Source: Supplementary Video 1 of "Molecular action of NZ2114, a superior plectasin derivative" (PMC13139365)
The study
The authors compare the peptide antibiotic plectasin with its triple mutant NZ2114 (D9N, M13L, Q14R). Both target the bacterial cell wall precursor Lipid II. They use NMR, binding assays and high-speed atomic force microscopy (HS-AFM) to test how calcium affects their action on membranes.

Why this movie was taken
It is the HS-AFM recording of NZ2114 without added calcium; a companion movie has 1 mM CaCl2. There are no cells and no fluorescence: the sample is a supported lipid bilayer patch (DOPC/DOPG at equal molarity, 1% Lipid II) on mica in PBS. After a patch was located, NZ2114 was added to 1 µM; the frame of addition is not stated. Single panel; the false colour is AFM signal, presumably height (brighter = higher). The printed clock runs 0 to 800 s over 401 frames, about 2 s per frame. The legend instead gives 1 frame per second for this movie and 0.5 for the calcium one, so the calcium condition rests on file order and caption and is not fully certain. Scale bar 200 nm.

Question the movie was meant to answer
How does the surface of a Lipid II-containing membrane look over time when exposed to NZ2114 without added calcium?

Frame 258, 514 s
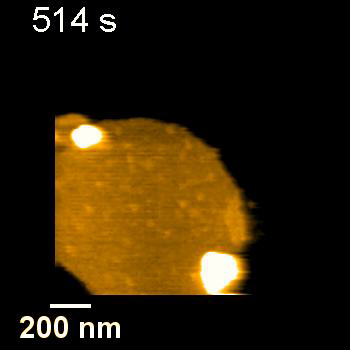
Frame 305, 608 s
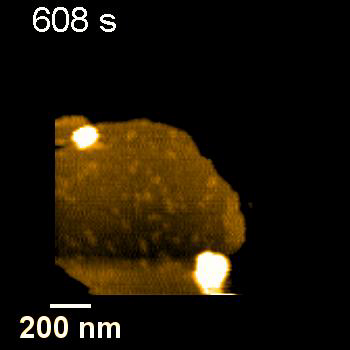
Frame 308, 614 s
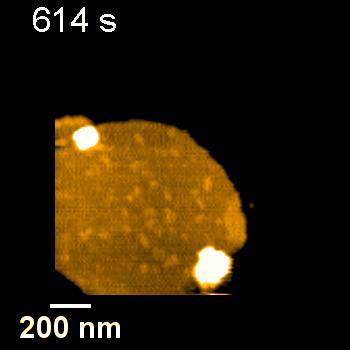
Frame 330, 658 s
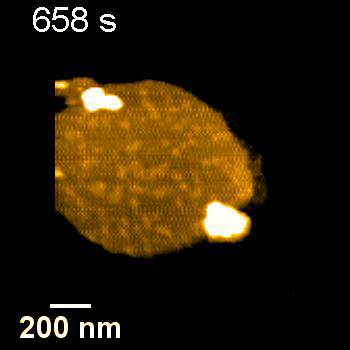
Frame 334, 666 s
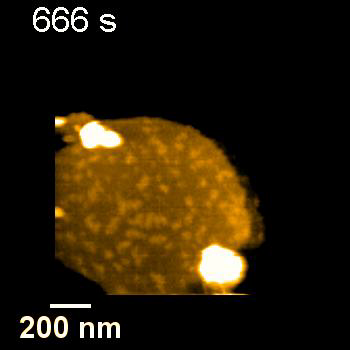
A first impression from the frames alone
Clusters slow down as they accumulate, as if approaching a jammed or gel-like state. Seen, from the earlier measurements in the notes: before about 520 s cluster positions match no better than chance after 2 s. At 774-800 s about four fifths reappear within 25 nm after 2 s, and nearly half after 16 s, against about a quarter by chance. Detected density roughly doubles over the longer period from 400-440 s to 750-800 s. Inference: growth alone should slow a membrane inclusion only weakly, because known membrane hydrodynamics gives a weak size dependence unless drag from the support dominates. So strong slowing suggests crowding, transient bonds between clusters, or pinning to mica through Lipid II in the lower leaflet. Arrested mobility of Lipid II could matter for cell wall synthesis, but this movie cannot test that.

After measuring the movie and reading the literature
Antibiotic clusters move less as they grow
On one patch of Lipid II membrane without added calcium, clusters of the antibiotic NZ2114 at first look almost completely rearranged from image to image, but in the last recorded stretch they become larger and stay recognisable for longer without freezing; the biggest single step falls at an undeclared join between recordings.

The tests that would settle cause cannot be run: true frame interval, tip force, a cushioned bilayer, lipid diffusion and a second low-calcium movie are all missing. Everything below concerns one membrane patch in one movie.

NZ2114 binds the cell wall precursor Lipid II and, without added calcium, forms small raised clusters. Early and late differ clearly. Around 440-510 s clusters reappear within 25 nm one frame later barely more often than chance (0.22-0.26 against 0.13-0.17); at the end 0.76 against 0.26. Poor early images do not explain this: thinned, weakened late frames with blank-frame texture still match at 0.47-0.56 against 0.14-0.16, and static spots planted in blank frames would have been recognised. One-frame correlation, noise subtracted, rises from 0.36 (frames 300-329) to 0.78 (386-400).

It is not shown that clusters slow steadily as they accumulate. The movie appears to be three joined recordings. At frame 330 the field jumps and creeps back, with new debris and a new rim, and the biggest step in persistence falls there. Frames before the join at one-frame lag resemble frames after it at two-frame lag (0.36 and 0.39), so a halved frame interval could produce that step. Before the join, in frames 280-329, persistence is flat after re-registration and at matched size although coverage rises. After it, slowing continues about threefold while number density is flat. So slowing within a recording is clear in one of the two recordings that contain clusters.

In that last recording clusters grow from 3,350 to 4,690 nm2 weighted area, larger ones persist better, and local density at matched size and height predicts little. I infer growth and linking, at about 50%. Against this, the overlap score favours large objects, height predicts as well as size, and size had no positive effect before frame 300. Matched objects rise only from 0.31 to 0.41, unevenly, so bonds between clusters are possible but weakly supported.

'Jammed or gel-like' is not supported. Memory keeps decaying, coverage is about 28%, and 5.8% of pixels stay occupied through the last frames, though that share was 1.7% earlier. Pinning and tip force are untested. The calcium movie has a sweeping carpet and no comparable clusters.

The paper describes small, mobile oligomers; in the text and HS-AFM figures I looked at it does not report mobility falling. Slower larger oligomers during membrane assembly are known for annexin-V. What is left as new is this one late case for NZ2114.

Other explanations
1. Changed frame interval or hidden gap at frame 330 (about 40% to contribute to the step; under 10% to explain everything). For: visible splice; legend 1 frame/s against clock 2 s/frame; frames 300-329 at lags 1, 2, 4 (0.36, 0.22, 0.09) resemble 336-350 at lags 2, 4, 8 (0.39, 0.29, 0.12). Against: within the last recording the 0.4 level moves from lag 2 to about lag 8. The movie cannot reveal the true interval.
2. Noise or sharpness (under 10%). Against: noise, thinning and planted-spot controls and constant late spot width. For: cluster height rises with time and predicts persistence.
3. Drift or creep after the splice (under 10%). Against: pairwise re-registration changes lag 1 by only 0.02-0.03 in the last recording.
4. Crowding (about 20% as main cause). For: area fraction and persistence rise together overall. Against: local density at matched size and height gives r from -0.11 to 0.19; area fraction rose in frames 280-329 with no slowing at matched size.
5. Bonds between clusters (about 20% as main cause). For: matched objects persist somewhat more late. Against: most of that lies at the splice. Untested directly.
6. Pinning to mica through lower-leaflet Lipid II (about 15%). For: more long-occupied pixels late. Against: continuing decay; early clusters on the same support move. Untested.
7. Changed tip force (about 10-15%). No force record; cannot be excluded, especially across the splice.

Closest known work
Nearest: PMC6255864 (opened), annexin-V on DOPC/DOPS by HS-AFM. Same: during assembly larger oligomers diffuse more slowly and crowding adds about 10%. Differs: no antibiotic or Lipid II, um2/s diffusion, ends in a crystal.
PMC7725780 (opened): daptomycin; fast small oligomers give way to slower dimples and static clusters. Differs: other structures, no Lipid II.
PMC11222147 (opened): plectasin on the same membranes; dynamic, loose supra-structure without calcium, dense carpet with it. No time course of cluster mobility in passages read.
PMC9365693 (opened): teixobactin-Lipid II fibrils join into sheets; no slowing measured in passages read.
PMC12412613 (opened): FocA/GlpF cluster mobility depends on lipid mix; equilibrium, not assembly.
Left as new: only that NZ2114-Lipid II clusters, in one patch, show this late loss of mobility.

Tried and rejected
Noise, low contrast and low density as full explanation. Drift after the splice. Local density as main predictor; the low/high density splits in a check favoured density but were confounded by cluster size and the object's own area. Late tip blurring. Scan-line texture as a frame-rate test: the 4.17 px vertical period looks like the trace/retrace pattern and says nothing about speed. No diffusion coefficient reported, because the correlation peak mixes motion, shape change and turnover and the frame interval is disputed. Early C2/C1 values (0.82 at frames 230-250, 0.71 at 260-280) are dominated by static background and the refinement floor (null/C1 0.65 and 0.46) and were not used as evidence. A check failed at registration and was replaced by a check. Part of the source paper was read before all measurements were finished.

